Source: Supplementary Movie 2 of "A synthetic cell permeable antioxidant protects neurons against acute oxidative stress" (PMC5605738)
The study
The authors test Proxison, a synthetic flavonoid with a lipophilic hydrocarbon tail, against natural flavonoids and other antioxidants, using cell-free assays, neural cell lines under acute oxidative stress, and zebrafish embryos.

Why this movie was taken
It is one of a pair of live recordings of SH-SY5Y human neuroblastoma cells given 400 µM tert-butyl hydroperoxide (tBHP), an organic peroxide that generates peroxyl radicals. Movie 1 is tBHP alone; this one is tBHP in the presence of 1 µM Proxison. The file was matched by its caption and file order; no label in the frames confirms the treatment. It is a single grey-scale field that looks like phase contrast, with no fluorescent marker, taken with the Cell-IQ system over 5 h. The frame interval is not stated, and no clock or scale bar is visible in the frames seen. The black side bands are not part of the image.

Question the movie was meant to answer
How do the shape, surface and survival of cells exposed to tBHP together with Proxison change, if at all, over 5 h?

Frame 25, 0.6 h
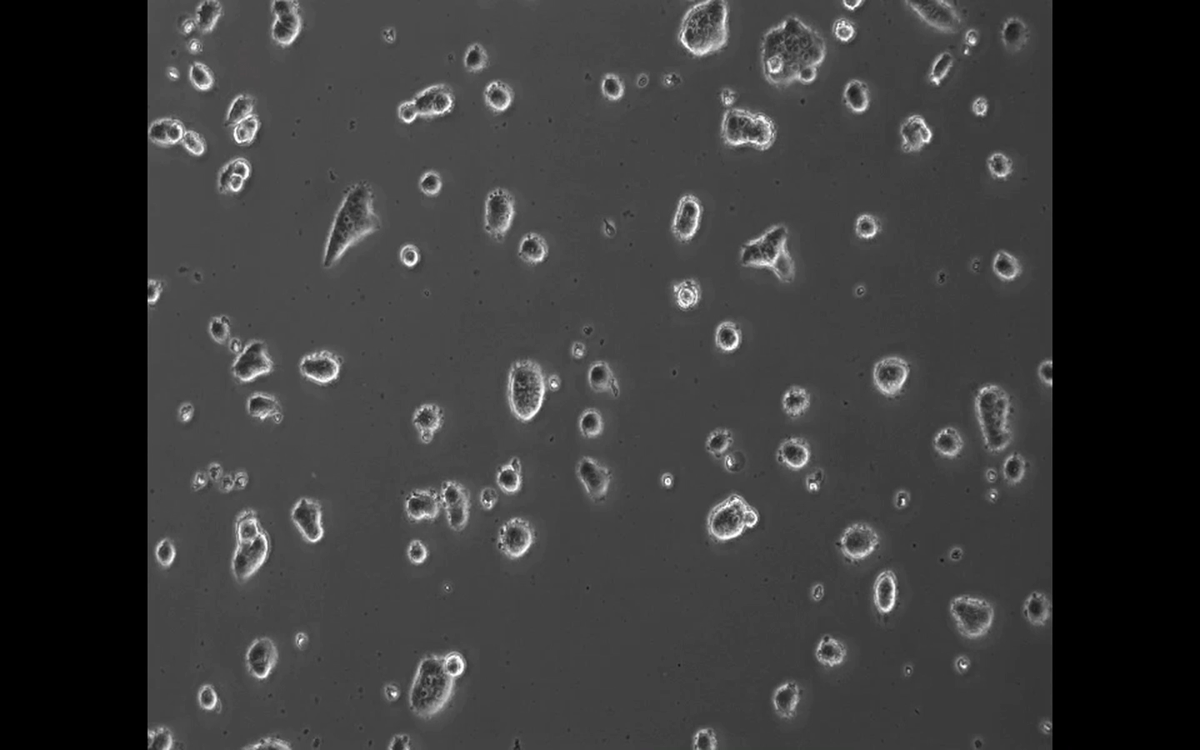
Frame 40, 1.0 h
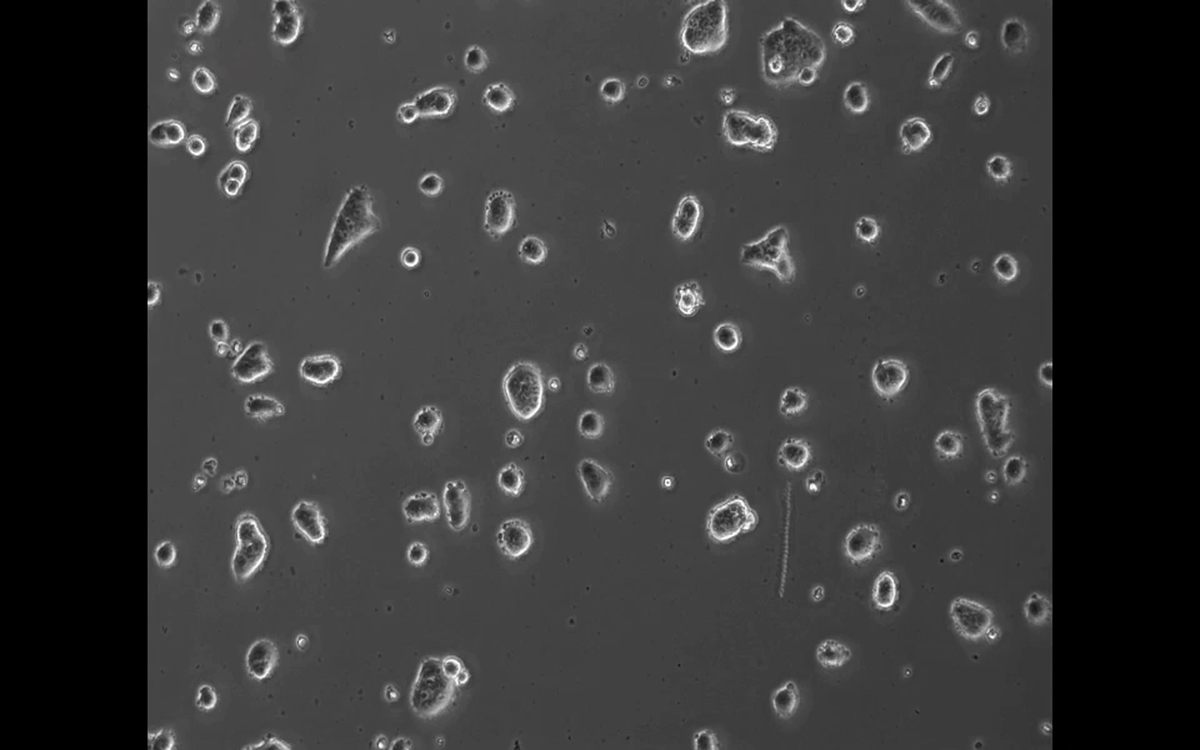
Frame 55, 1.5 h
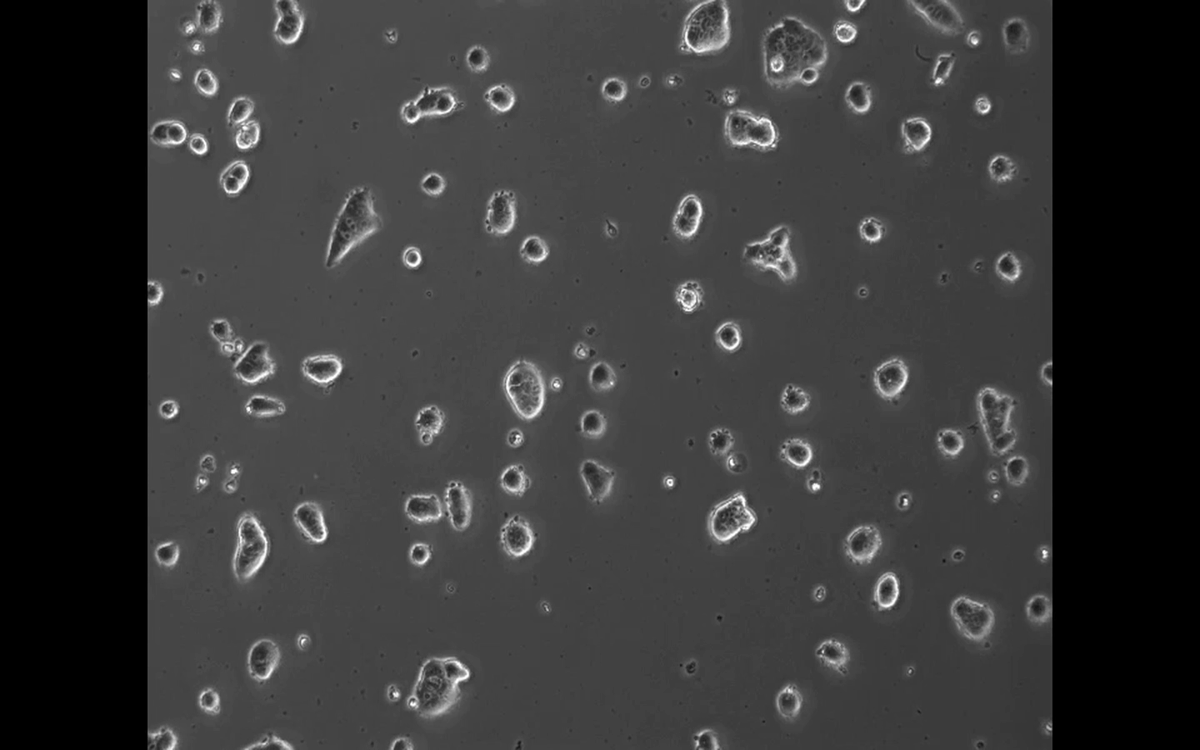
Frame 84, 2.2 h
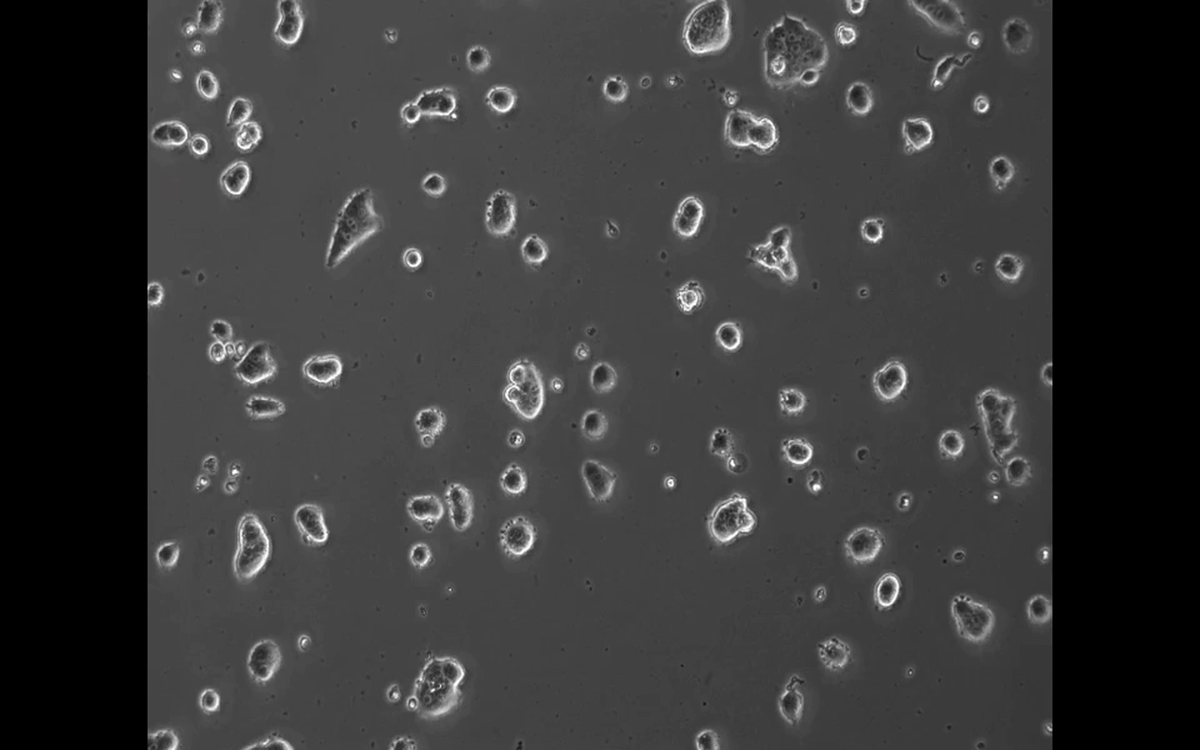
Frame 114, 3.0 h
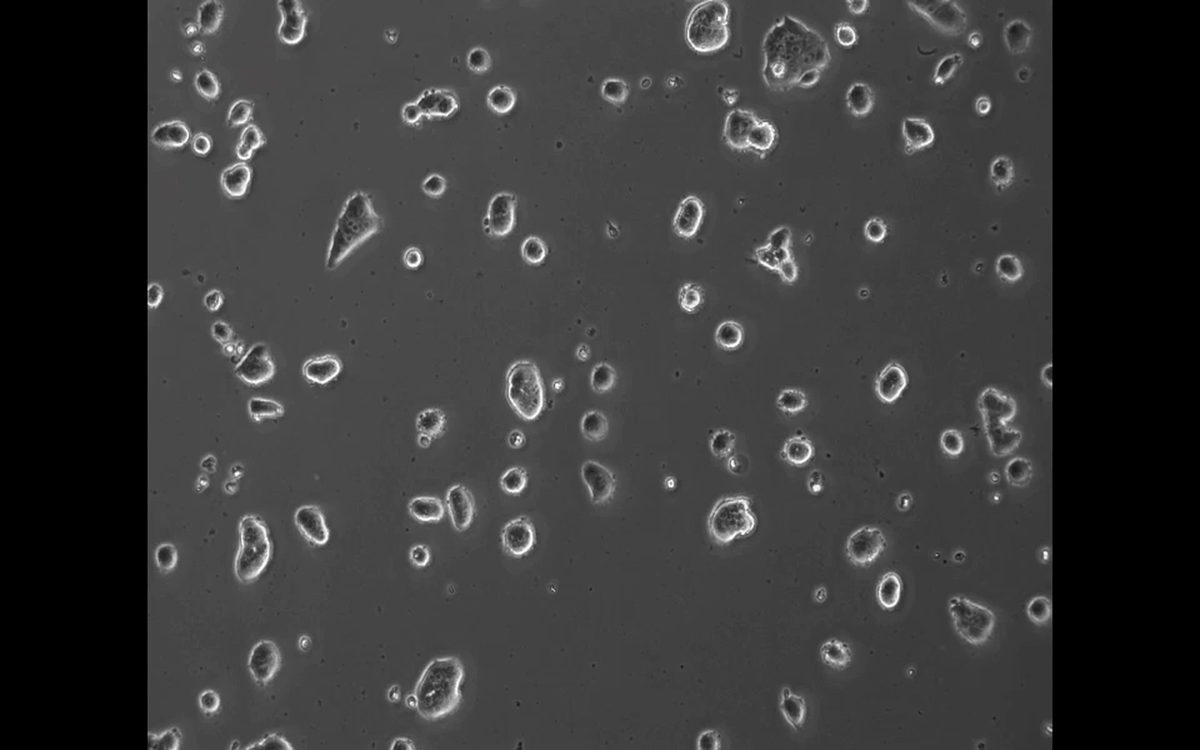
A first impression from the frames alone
Two equal round lobes appear on a creased flank and merge back: a possible division within a cluster under 400 µM peroxide. Seen: a sharp radial crease at 1.5 h, two equal bright-rimmed round lobes side by side at 1.9-2.2 h, a flattened cleft at 2.3-2.6 h, and a smooth oval by 2.7 h that lasts to 5 h. Known: single blebs usually retract within minutes, whereas mitotic rounding, a pair of round daughters and respreading take about this long. Inference: one member of the cluster may have divided and its daughters respread. That would mean the cell cycle machinery still works in a dose meant to kill. Giant, slowly retracting blebs or two cells rounding up together remain possible.

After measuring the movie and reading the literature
Paired lobes in a cluster: division not proven
In nerve-tumour cells given a peroxide plus an antioxidant, one clump briefly showed two equal round lobes that sank back in; a dividing cell could do this, but so could two neighbours rounding up, because the movie has only 13 real pictures and no parent cell was seen.

The large bodies in this movie appear to be compact clusters of neuroblastoma cells. On the left flank of the central one a bright crease appears, then two equal bright-rimmed lobes, then a shallow cleft, then a smooth oval that lasts to the end. The first reader described these shapes correctly. Still frames could not show that the file holds only 13 different pictures, each repeated about 15 times. Crease, lobes and cleft are each seen once, about 25 minutes apart if evenly spaced.

Division was not tested directly, since nothing marks the chromosomes, and the indirect test came out against it. No round parent was found in any of the five pictures before the lobes: ring completeness there was at most 0.86, against 0.97-1.0 for round cells in two other clusters. That test is not specific and the cluster's own rim confuses it, so a buried parent remains possible. The crease also precedes the lobes, at the site of the later cleft, and a near-complete small ring already marks the upper lobe. This is what two cells lying side by side would show before rounding together.

In favour of division is another small cluster that runs through one round cell, a figure-of-eight, two round lobes, a creased oval and a smooth oval. It is one of 27 bodies viewed. Paired lobes settled into a smooth outline in three of the 27, and a parent was seen first in one of those three. The central lobes, about 15 px, are near in size to its daughters, 12-14 px. Blebs are less likely: most blebs in the peroxide-only movie are smooth, dark and thin-rimmed and grow until the cell collapses, unlike these thick-rimmed, textured lobes.

I put paired rounding of neighbours at 45%, division at 40% and retracting blebs at 14%. The broader inference, that the cell cycle still works under this dose, is not shown. The clearest sequence started from a cell already round at the first picture, so it could only show that a mitosis finished. None of 13 large bodies in the peroxide-only movie settled back to a lasting smooth oval, but there is one field per treatment and no untreated movie.

The parts of the paper read, its supplement and Figures 2 to 5 do not report this event. Cells that round out of confinement, divide and return are known in MDCK. Faster imaging with a nuclear marker would decide.

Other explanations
1. Division of one member, daughters re-flattening (about 40%). For (seen): 1 of 27 bodies, A (x~238, y~178), shows round cell (picture 1), small figure-of-eight (2), two round lobes (3-4), creased oval (5), smooth oval (6-7), and the central lobes pass through similar later stages. Central lobes ~15 px against 12-14 px for A's. For (inferred): two 15 px spheres equal one ~19 px sphere, and B's round cell measures 17-19 px; the cell could have rounded and split unseen between pictures 4 and 5. Against: no parent in 0 of 5 pictures; crease precedes lobes; about one ~25 min gap would have to hide rounding and splitting, whereas B stays round for at least three pictures. A's own round cell measures only 14-16 px by the ring test, so the volume match rests on B.
2. Nucleus-free blebs that retract (about 14%). For: caption reports small amounts of blebbing; Supplementary Fig. 2 shows an isolated Proxison cell lobed at 2.5 h and round at 5 h; blebs could come and go unseen between pictures. Against: most Movie 1 blebs are smooth, dark, thin-rimmed and enlarge until collapse, while these lobes have thick bright rims and textured interiors.
3. Artefact (about 1%). Against: local change, neighbours unchanged, progressive over pictures. The steady 'duration' of each stage within a run is, however, an artefact of repeated frames.

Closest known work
Nearest: PMC4696517 (opened by keyword). MDCK cells rise out of confinement to divide and both daughters return between micropillars. Same: rounding out, pair, re-integration. Differs: other cells, no oxidant, mitosis imaged directly.
PMC10329692 (opened by keyword): differentiated SH-SY5Y recover from membrane blebbing after ethanol is washed out. Same line and reversible surface change; differs in that the stressor is removed and no division is described in the passages read.
PMC5632912 (opened by keyword): 0.03 mM H2O2 delays prometaphase/metaphase in mouse zygotes; other cell and oxidant.
PMC7614879 (abstract opening only): Ras alters mitotic rounding and respreading.
Left as new: one unproven instance of paired lobes settling back under tBHP plus Proxison; no new mechanism. Searches found no direct match, which is weak evidence of absence.

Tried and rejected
Solidity of segmented outlines: 21 of 62 tracked bodies in Movie 2 dip by >0.03 and recover, mostly halo and segmentation noise; it placed the central dip at picture 7, not 6, so it does not single out this event. Radial rim contour and hull: jumped between halos, rejected. First crops of other clusters were mis-centred, redone in a check. Scale in µm not derived: Supplementary Fig. 2 crops could not be matched to the movie. B kept only as an example of a round cell that sinks back: its picture-4 pair is very unequal (large ~14-16 px, small ~10 px by eye). Counts in a check are by eye and unblinded; the six smallest bodies over the cut in Movie 2, except A, and seven in Movie 1 were not in the gallery. An earlier draft put division first at 45%; the ring already present in picture 5 and the wider count lowered it.

